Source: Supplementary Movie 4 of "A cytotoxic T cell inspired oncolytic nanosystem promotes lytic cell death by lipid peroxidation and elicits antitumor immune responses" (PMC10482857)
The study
The authors build "TIOs", particles of about 10 µm made from macrophages loaded with light-responsive nanoparticles, then treated with liquid nitrogen so they are no longer living. The nanoparticles carry a photosensitizer (Ce6) and the GPX4 inhibitor RSL3, and are designed to respond to 980 nm near-infrared (NIR) light. The authors test what TIOs do to tumour cells in culture and in mice.

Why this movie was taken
It belongs to a set of six time-lapse movies of three mouse tumour lines (4T1, CT26, EMT6) bound to TIOs, each filmed with or without NIR. This one is CT26 cells with TIOs, in the dark (no NIR): the unirradiated counterpart of Movie 3. Single panel, greyscale, apparently transmitted light, with no colour marker; black borders surround the field. A scale bar is at lower right, but its label is not legible. Frame interval and total duration are not stated. No label in the frames says which objects are TIOs.

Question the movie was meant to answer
What happens to the shape and integrity of CT26 cells bound to TIOs when no NIR light is given?

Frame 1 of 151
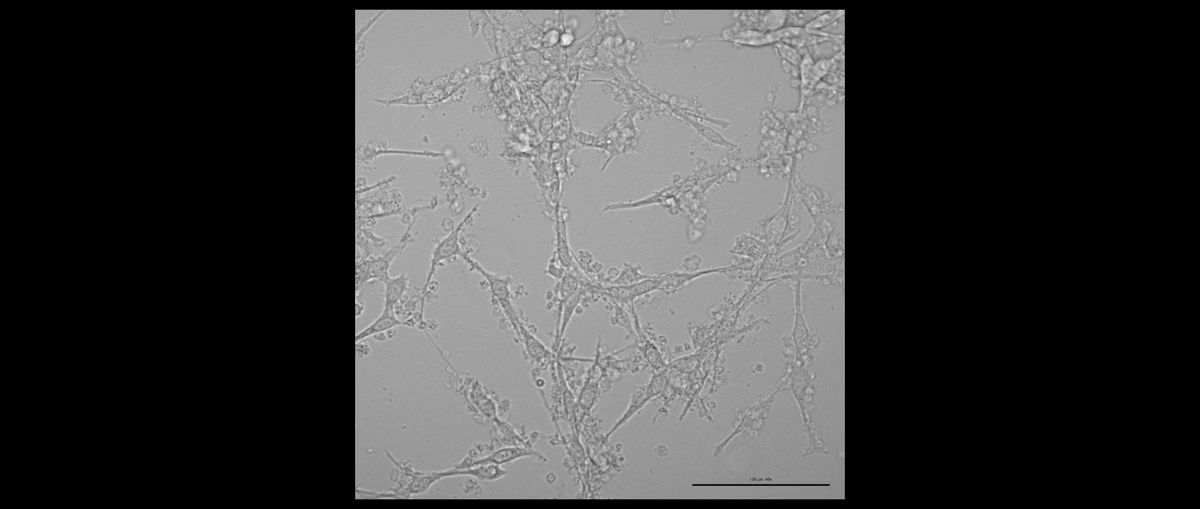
The system is a culture of CT26 mouse colon carcinoma cells carrying TIOs, which are dead, frozen macrophage bodies that cannot crawl or engulf but probably still stick through preserved surface proteins. The tumour cells hold their shape through adhesion to the dish, a working cytoskeleton and an intact plasma membrane. GPX4 protects that membrane by reducing lipid peroxides. RSL3 blocks GPX4, and excited Ce6 makes reactive oxygen, so together they should favour ferroptosis, in which cells typically swell and their membranes fail. Without NIR, Ce6 should stay largely idle, so this movie probes whether contact with TIOs, or RSL3 leaking from them, harms the cells by itself.

At the start most CT26 cells look intact and well attached: they are spindle-shaped or branched, stretch long tapered processes into a network, and several show an outlined nucleus with nucleoli. Rough, granular round bodies, far smaller than the cells, are probably the TIOs; they stud cell bodies and processes and are sparse on bare substrate, which fits binding to cells. Some could instead be debris or blebs. A few bright, rounded bodies in the dense upper cluster might be dividing, loosely attached or dying cells; one frame cannot tell.

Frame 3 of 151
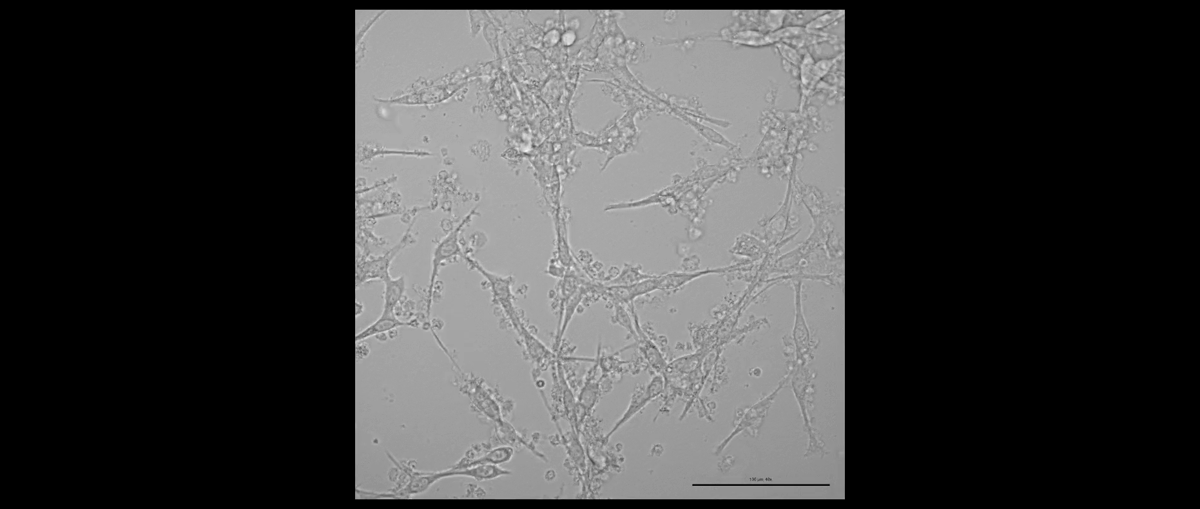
The CT26 cells are actively remodelling their attachments, so contact with TIOs has not stopped their motility in the dark. The isolated process at the left edge shortens steadily along its length, leaving small round bodies beyond its tip. Lower down, a spindle cell draws in its tapered end between the second and third frames and finishes blunt, with its nucleus plainly outlined, while the thin strand linking two neighbouring cells thickens. Probably old adhesions are letting go and actomyosin is pulling the processes in, as in ordinary migration. Early retraction from stress would look similar, but these cells show no ballooning or loss of outline.

Granular bodies, probably TIOs, are still arriving: one comes into focus beside the branched cell on the left, and another on bare substrate near the lower right. Dead particles would do this by sinking or drifting, with cells catching those that touch. The two bright round bodies in the upper cluster persist without dividing or bursting.

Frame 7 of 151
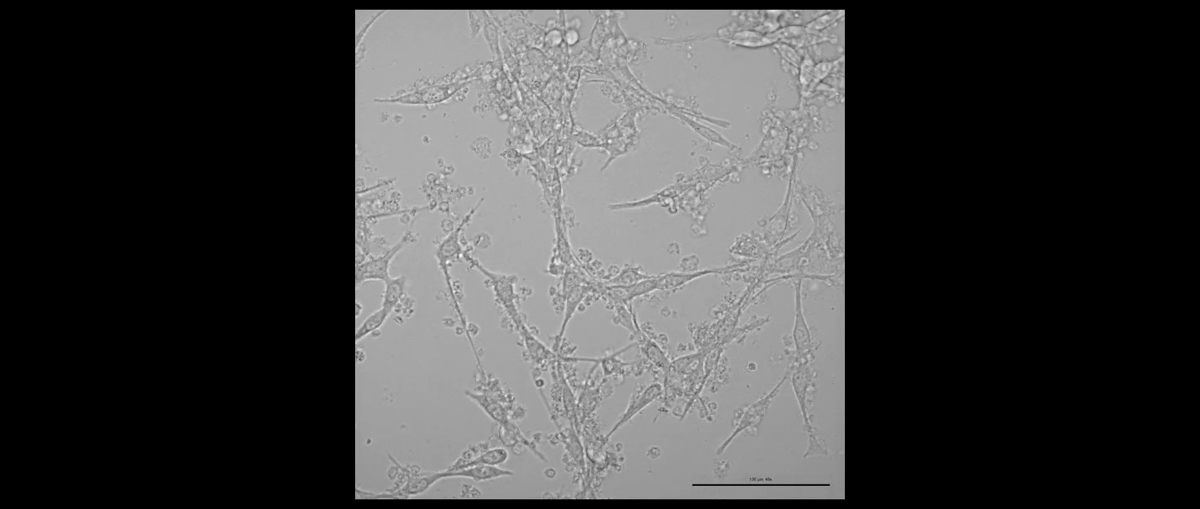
The CT26 network is under tension, and one of its junctions has just given way. A spindle cell near the left edge had its tip at a kink in the long process joining the branched cell to the cell below. Between the fourth and fifth frames that tip pulls back and its cell ends blunt, while the process straightens and moves away with granular bodies, probably TIOs, still along it. It then stays nearly straight, without breaking. Most likely the side adhesion failed and stored actomyosin tension pulled both partners apart. The particles' displacement with the process supports real attachment rather than chance overlap.

The isolated process at the left edge, already shortening, leaves view in the same step; a longer gap between frames could make these changes look sudden. In the lower-left pair, the upper cell now shows a pointed end beside its particle cluster, while the flat body joined to its other end becomes a clear, smooth, blister-like dome. That could be a large membrane bleb from local injury, or a cell losing its grip and rounding. It does not burst, and the other cells keep their outlines, so most of this still looks like adhesion turnover.

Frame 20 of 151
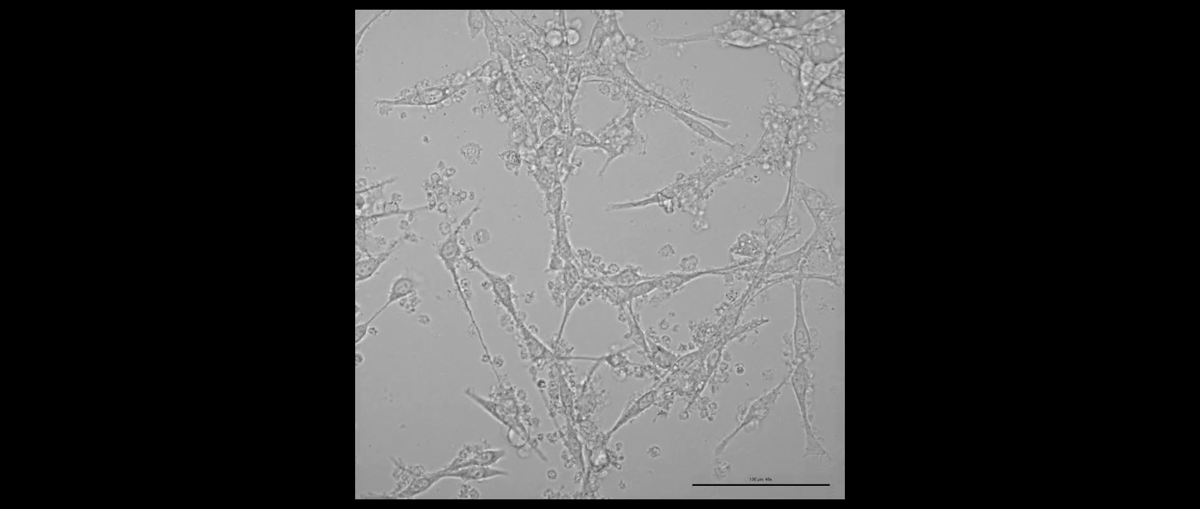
The CT26 cells are still breaking and rearranging contacts, which takes working adhesions and cytoskeleton. At the left edge, the branched cell and the spindle cell below it stay joined at first, then part; the freed end of the spindle cell draws back and rounds around a clear nucleus, while its opposite process stays anchored. Probably the cell-cell adhesion failed and actomyosin pulled in the free end. Faint sheets already ruffle at that rounded end.

Probable TIOs travel with the cells. The pair astride the branched cell's long process shifts about 25 µm toward the lower cell, taking the scale bar as 100 µm. Another body leaves that process and crosses more than 20 µm of bare substrate toward the rounded cell's own particle cluster. Dead particles cannot crawl, so the cells are probably hauling them, perhaps by process stretching and by a membrane too thin to see. The blunt spindle cell in the lower centre keeps its free end short of the neighbouring cluster.

The blister-like body on the lower-left cell becomes rounder and clearer, with a sharp outline. It could be a membrane bleb from local injury, perhaps from leaked RSL3, or a rounding cell. It neither bursts nor visibly spreads to neighbouring cells, so any dark toxicity looks local so far.

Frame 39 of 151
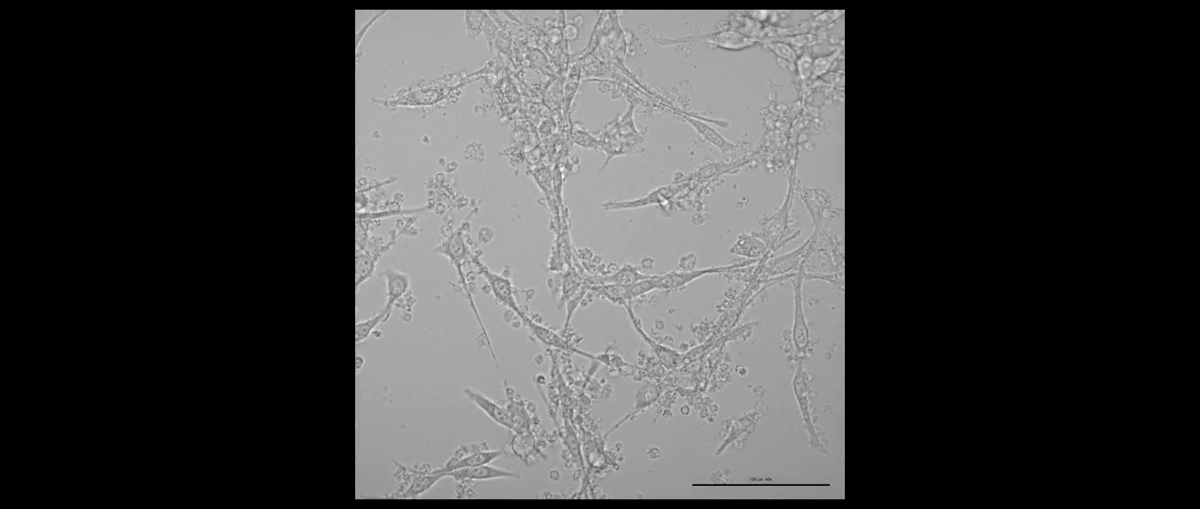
The CT26 cells are crawling along and letting go of one another in the dark. In the lower centre, a particle-studded spindle cell advances along the thin strand to its small neighbour: its body lengthens and the strand thickens and shortens, probably as cytoplasm flows into a leading process. Further right, the blunt spindle cell gathers its body beside the particle-laden cluster and its tail narrows to a thin thread, as in a migrating cell whose rear adhesion still holds.

The branched cell's long process thins and ends just short of the lower cell by the last frame. The granular body on it, probably a TIO, had moved steadily toward that cell and stays there, perhaps drawn along by the lower cell's grip. At lower right another cell lets go of its neighbour and contracts into a short, ragged shape; this could be migration or stress.

The blister-like body persists without bursting and now shows faint granular contents. One of the two bright bodies in the upper cluster is no longer distinct, through flattening, departure or loss of focus. There is no widespread swelling or lysis.

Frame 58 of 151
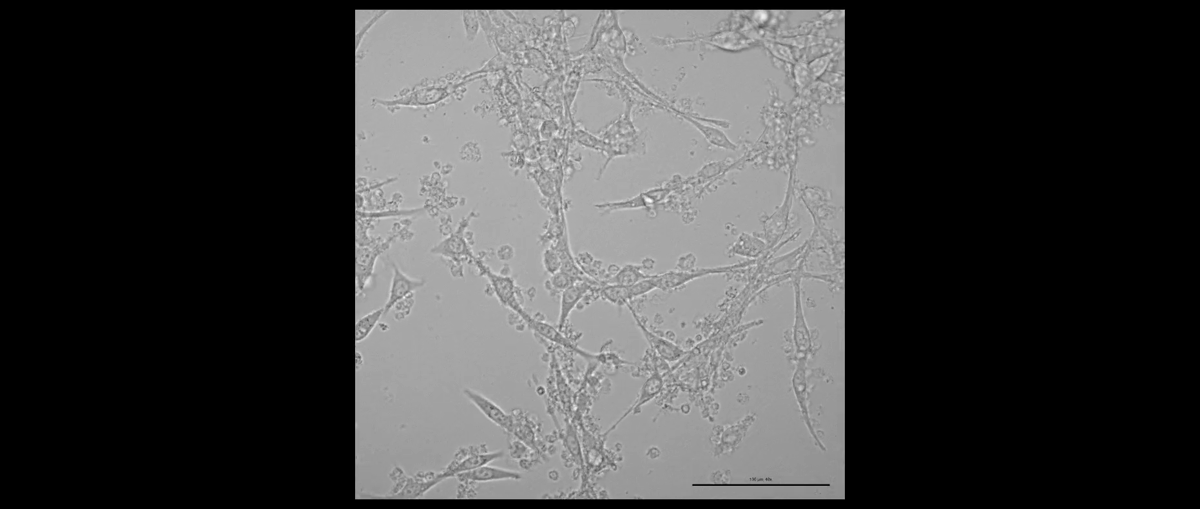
The branched CT26 cell loses its last distal anchor. From early in the interval its long process shortens steadily, trailing a hair-thin strand that still reaches toward the lower cell, then retracts faster over the last few steps to a short, particle-bearing stub. The probable TIO on it rides inward throughout, at nearly 3 µm per frame and then about twice that, taking the scale bar as 100 µm, so it is bound to the process. Steady actomyosin pulling against a slipping attachment, then release of the strand, fits this better than one sudden snap. The cell keeps its outline and nucleus and extends a new point on its far side, as a cell does when it shifts its front away from a failing rear.

The spindle cell below, which had rounded its freed end, now pushes out a thin ruffling sheet and becomes triangular with two points. New actin-driven protrusion from a cell still carrying particles argues against dark toxicity there. The ragged lower-right cell also broadens, favouring reshaping over progressive collapse.

The blister-like body at lower left loses its smooth outline late, turns granular and shrinks to a darker, compact body in the same place. Resorption or contraction of a rounded cell fits this; a rupture between frames is not excluded. Its spindle-shaped neighbour stays intact, so any injury remains local.

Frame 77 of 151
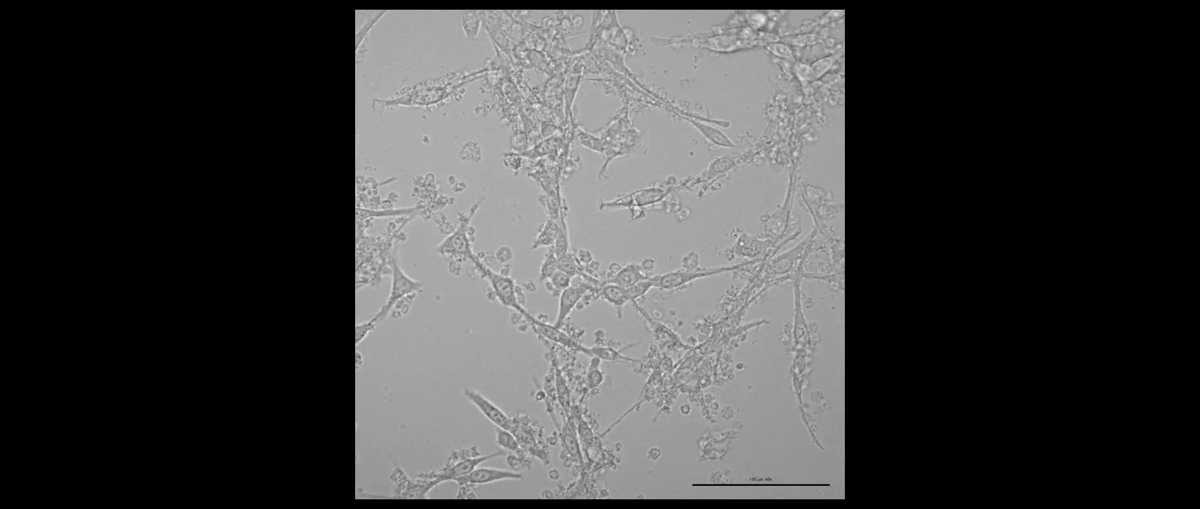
CT26 cells are still translocating and respreading in the dark, though a few now look less healthy. At the end of the thin lower-centre strand, the small particle-covered body gradually elongates into a spindle with an outlined nucleus, probably by spreading or by moving out from under the TIOs. At lower left, the compact body left where the blister had been gains a smooth, firm outline and looks like an intact cell. The blister was therefore probably a cell that rounded or blebbed and then recovered, though a cell crawling out from beneath would look similar. In the middle of the field, a cell with a clear nucleus fills out behind the bright refractile body, while its process reaches beyond it.

Just below the strand, another cell condenses into a teardrop with a narrow neck and small terminal knob, probably a retracting process. The ragged lower-right cell becomes flat and faint and loses its clear nucleus, weakening the earlier reading of simple reshaping; thin spreading or degeneration could explain it. Several spindles, including the far-right pair, look rougher, from added particles or small blebs. Widespread ballooning or lysis is still absent.

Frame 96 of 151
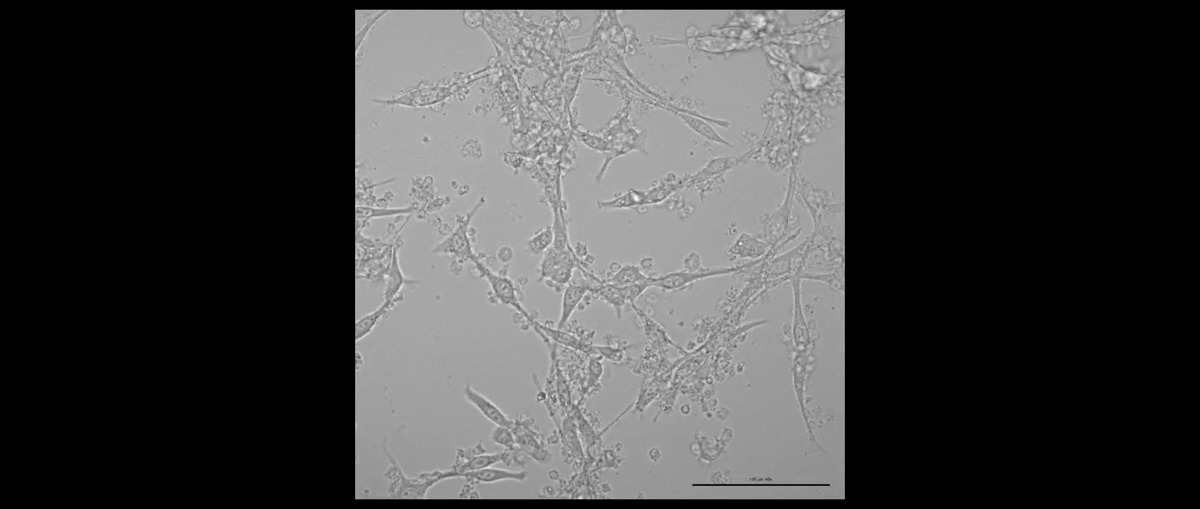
CT26 cells keep migrating in the dark, with a few local changes that could be injury. Beside the particle-rich cluster at lower centre, a cell moves its body into its long, thin process, and the process shortens as the body advances. This is probably actomyosin hauling the nucleus along an anchored leading process. Later the same cell frays at its edges and its nucleus becomes hard to see, so it may be injured, spreading thin or hidden by particles. The neighbouring teardrop cell takes back its terminal knob, supporting retraction.

At the central junction, rounded cells press together into one broad, granular mass, but dark nucleoli stay visible inside it, which favours tight packing over degeneration. The ragged lower-right cell rounds into a lumpy body early in the interval and then begins to regain corners, so it is not simply collapsing; particles still hide its nucleus. At the upper edge, a spread cell pulls in its corner and starts to round.

Elsewhere, the far-right pair spreads a small foot at its lower tip, and most spindles keep their outlines. Any dark damage remains patchy, not culture-wide.

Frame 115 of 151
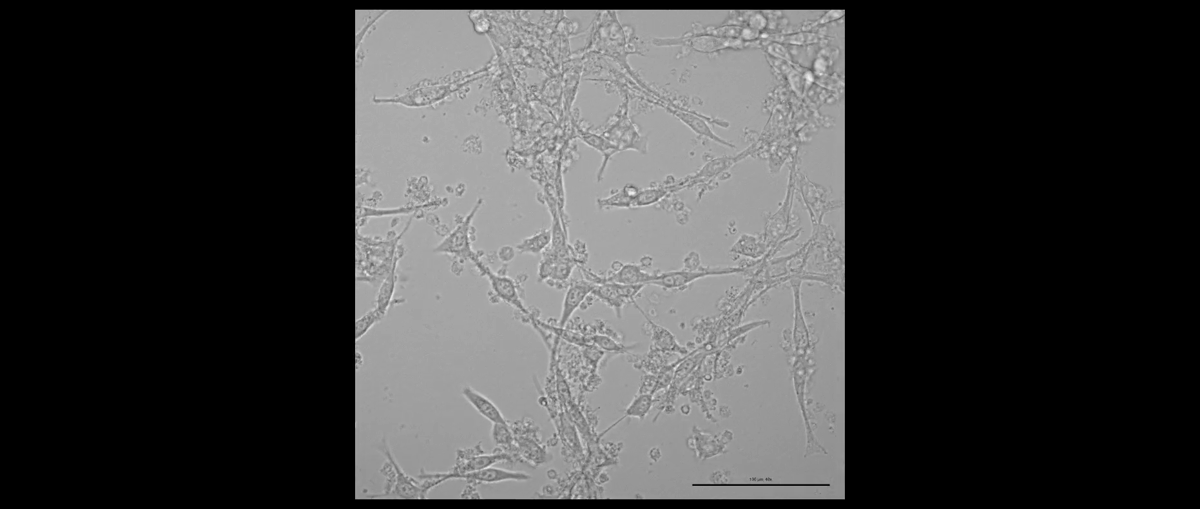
The CT26 cells still divide in the dark. At the upper edge, the cell that had begun to round becomes a smooth sphere, holds a width of about 16 µm (scale bar taken as 100 µm) for some ten frames, then lengthens and pinches across its middle in the last two. This is most likely chromosome separation followed by a contractile actomyosin furrow. In the upper-right cluster, one bright mass draws apart into two bright bodies within a few frames. That is probably a second division, though poor focus leaves overlap or fragmentation possible.

Migrating cells also recover. The frayed cell beside the particle-rich cluster regains a smooth, compact outline while its thin process stays anchored, so the fraying was probably transient thin spreading or particle cover. Above it, another cell moves into the cluster, drawing out a fine tether behind, probably because the front pulls while the rear adhesion holds.

Protrusion continues too: the process at the left edge pushes past its particle clump, and the foot of the far-right pair broadens into a fan, both likely actin-driven. The lower-right cell spreads a flat, cornered edge beneath its particles, which argues against degeneration. The teardrop cell slides against the strand and turns granular, and its nucleus blurs. Dark damage, if any, remains patchy.

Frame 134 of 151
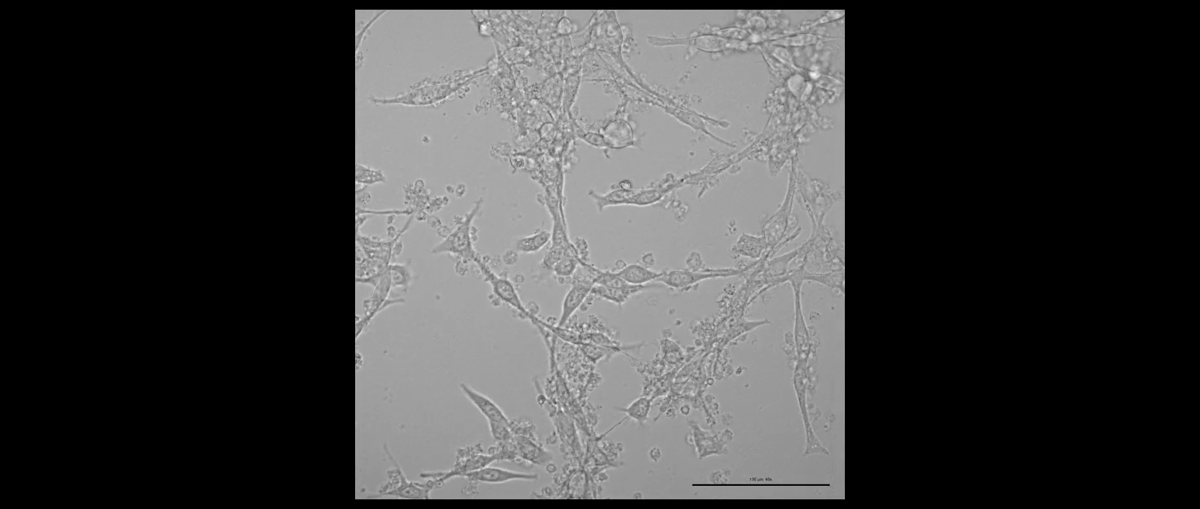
The upper-edge CT26 cell finishes dividing despite the TIOs in the culture. Its furrow closes in the first frames, leaving two bright, rounded daughters; one soon dims and flattens while the other stays rounded longer, as daughters do when they re-adhere after mitosis.

Two more cells round up late in this interval. The angular cell beside the central mass keeps its shape until about two-thirds through, then loses most of its corners and becomes a smooth, clear dome, while the process beneath it and its spindle neighbour shortens to a stub. In the upper-right cluster, a smooth two-lobed body enlarges over a similar period. Swelling from membrane injury, perhaps by leaked RSL3, would produce this shape, but the completed division makes mitotic rounding at least as likely. Neither cell visibly bursts.

The fine tether pulled out by the cell joining the lower cluster snaps free and shortens quickly, as a stretched process does when its rear adhesion fails. The left-edge process thins and withdraws, reversing its earlier advance, while a cell just below it spreads a rounded sheet into which its nucleus moves. The cell under the bright refractile body also extends a forked foot. Two upper-right spindles become rough and faint, but most cells remain attached and active, so damage stays patchy.

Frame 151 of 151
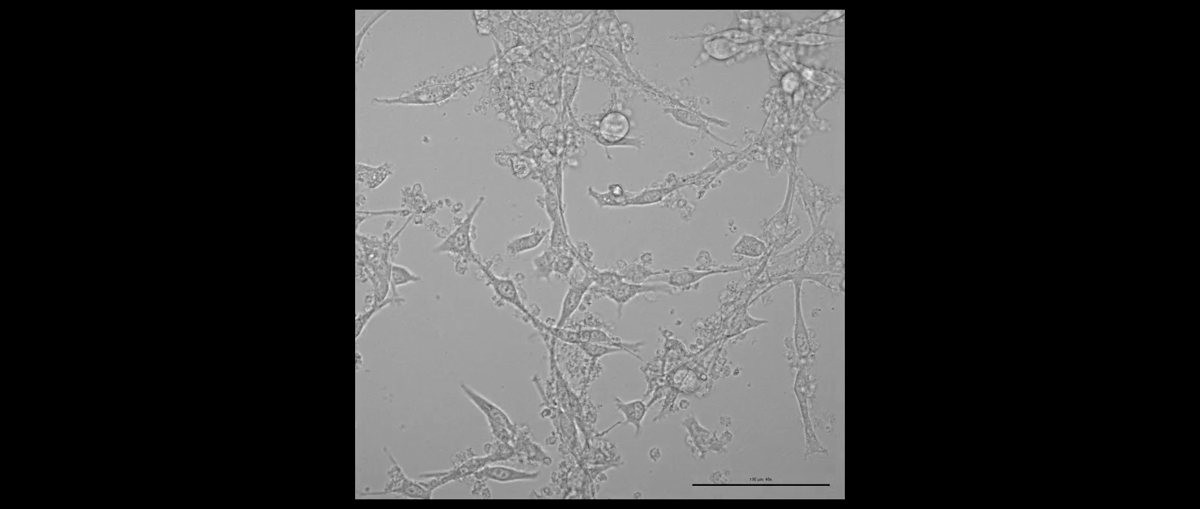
The CT26 cells finish the dark run mostly attached and motile, and the dome-shaped cell now looks more mitotic than injured. It tightens into a near-perfect sphere around mid-interval, holds a width of about 22 µm (scale bar taken as 100 µm), and develops parallel internal bands, possibly aligned or separating chromosomes. Mitotic rounding would do this through cortical tension and osmotic pressure [PMC7423972], whereas ferroptotic ballooning ends in membrane rupture [PMC10987646]. Its rim stays crisp. It is wider than the cell that divided earlier and no cleavage is seen, so swelling is not excluded.

Two more cells round up: a mottled one within the lower-right particle cluster, and a smooth oval one in the upper-right cluster whose trailing process thins to a filament. The nearby two-lobed body becomes more compact, weakening its earlier reading as swelling. The remaining bright daughter of the upper-edge division dims and settles into its neighbours.

At the left edge, the rounded sheet sharpens into a point, and a cell on the central strand sends out a spike, so protrusion still works. The lower-right cell shifts and keeps pointed projections. One central spindle turns granular, but there is no widespread lysis; TIO contact without NIR leaves most cells intact over this recording.

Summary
CT26 cells hold their shape through adhesion, actomyosin tension and an intact membrane, which GPX4 protects from lipid peroxidation. The TIOs are not living and can only settle, stick and be carried. In the dark Ce6 should stay idle, leaving contact itself and any leaked RSL3 as the likely particle-related stresses.

At frame 1 most cells were spindle-shaped or branched, studded with granular bodies that are probably TIOs. By frame 7 a junction had given way under tension, and between frames 39 and 58 the branched cell's long process retracted steadily, then faster, to a stub. Cells kept protruding and respreading: the rounded cell at the left edge became angular by frame 58, and bodies followed their leading processes through frames 77–115. One cell at the upper edge rounded, pinched in two around frame 115 and left two daughters, so CT26 cells could complete division in this culture. Some cells turned rough or granular from about frame 77, but the most suspicious ones recovered shape: the frayed cell by frame 115, and the lower-right cell, which rounded near frame 82 and then spread again. Several cells rounded up between frames 115 and 151, and one became a smooth sphere.

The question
Without NIR, most CT26 cells kept attached, elongated or branched shapes and continuous outlines, and many changed shape as motile cells do. Frames 1, 58, 115 and 151 show this best. There was no culture-wide ballooning or lysis. Integrity was not perfect: a blister-like body formed by frame 7 and was gone by frame 58, though a compact, intact-looking cell then occupied its place; a few cells became granular, and some rounded late. In the irradiated counterpart, Movie 3, most cells withdraw their processes, round up and swell into pale bodies with blurred outlines by the last frames. Nothing comparable spreads through this field.

The movie answers the question for shape and gross integrity. It has no viability or membrane-leak dye, no TIO label, no TIO-free control and no stated duration, and each condition is one field, so mild dark toxicity cannot be excluded.

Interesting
First, rounding and division. The upper-edge cell held a sphere about 16 µm wide before cleaving (scale bar taken as 100 µm). The late sphere holds about 22 µm with a crisp rim and sharpening internal bands, unlike the pale swollen cells of Movie 3, but its larger size leaves slow swelling possible. I lean moderately toward mitosis for it. Longer filming with a DNA dye and propidium iodide would decide.

Second, particle redistribution. The lower-left spindle is rough with particles at frame 1, but at frame 58 its body is smooth and particles gather at one end. Bodies on the branched cell's process moved outward by some 25 µm between frames 7 and 20; one of them reached the lower cell and stayed there, while another later rode back with the retracting process. Cells may sweep or haul bound TIOs, or crawl out from under them, which could make the photosensitizer dose uneven. Confidence is moderate. Labelled TIOs tracked with an actin reporter, with and without myosin inhibition, would test it.

Third, reversible deterioration. The blister-like body and the ragged lower-right cell both looked injured, yet an intact-looking cell later stood in the first place and the second spread again. This could be sublethal damage that membrane repair and GPX4 contain, or ordinary detachment and respreading. Confidence is low, because particles hide cell edges. A lipid-peroxidation probe, with ferrostatin-1 and RSL3-free TIO controls, would test this.

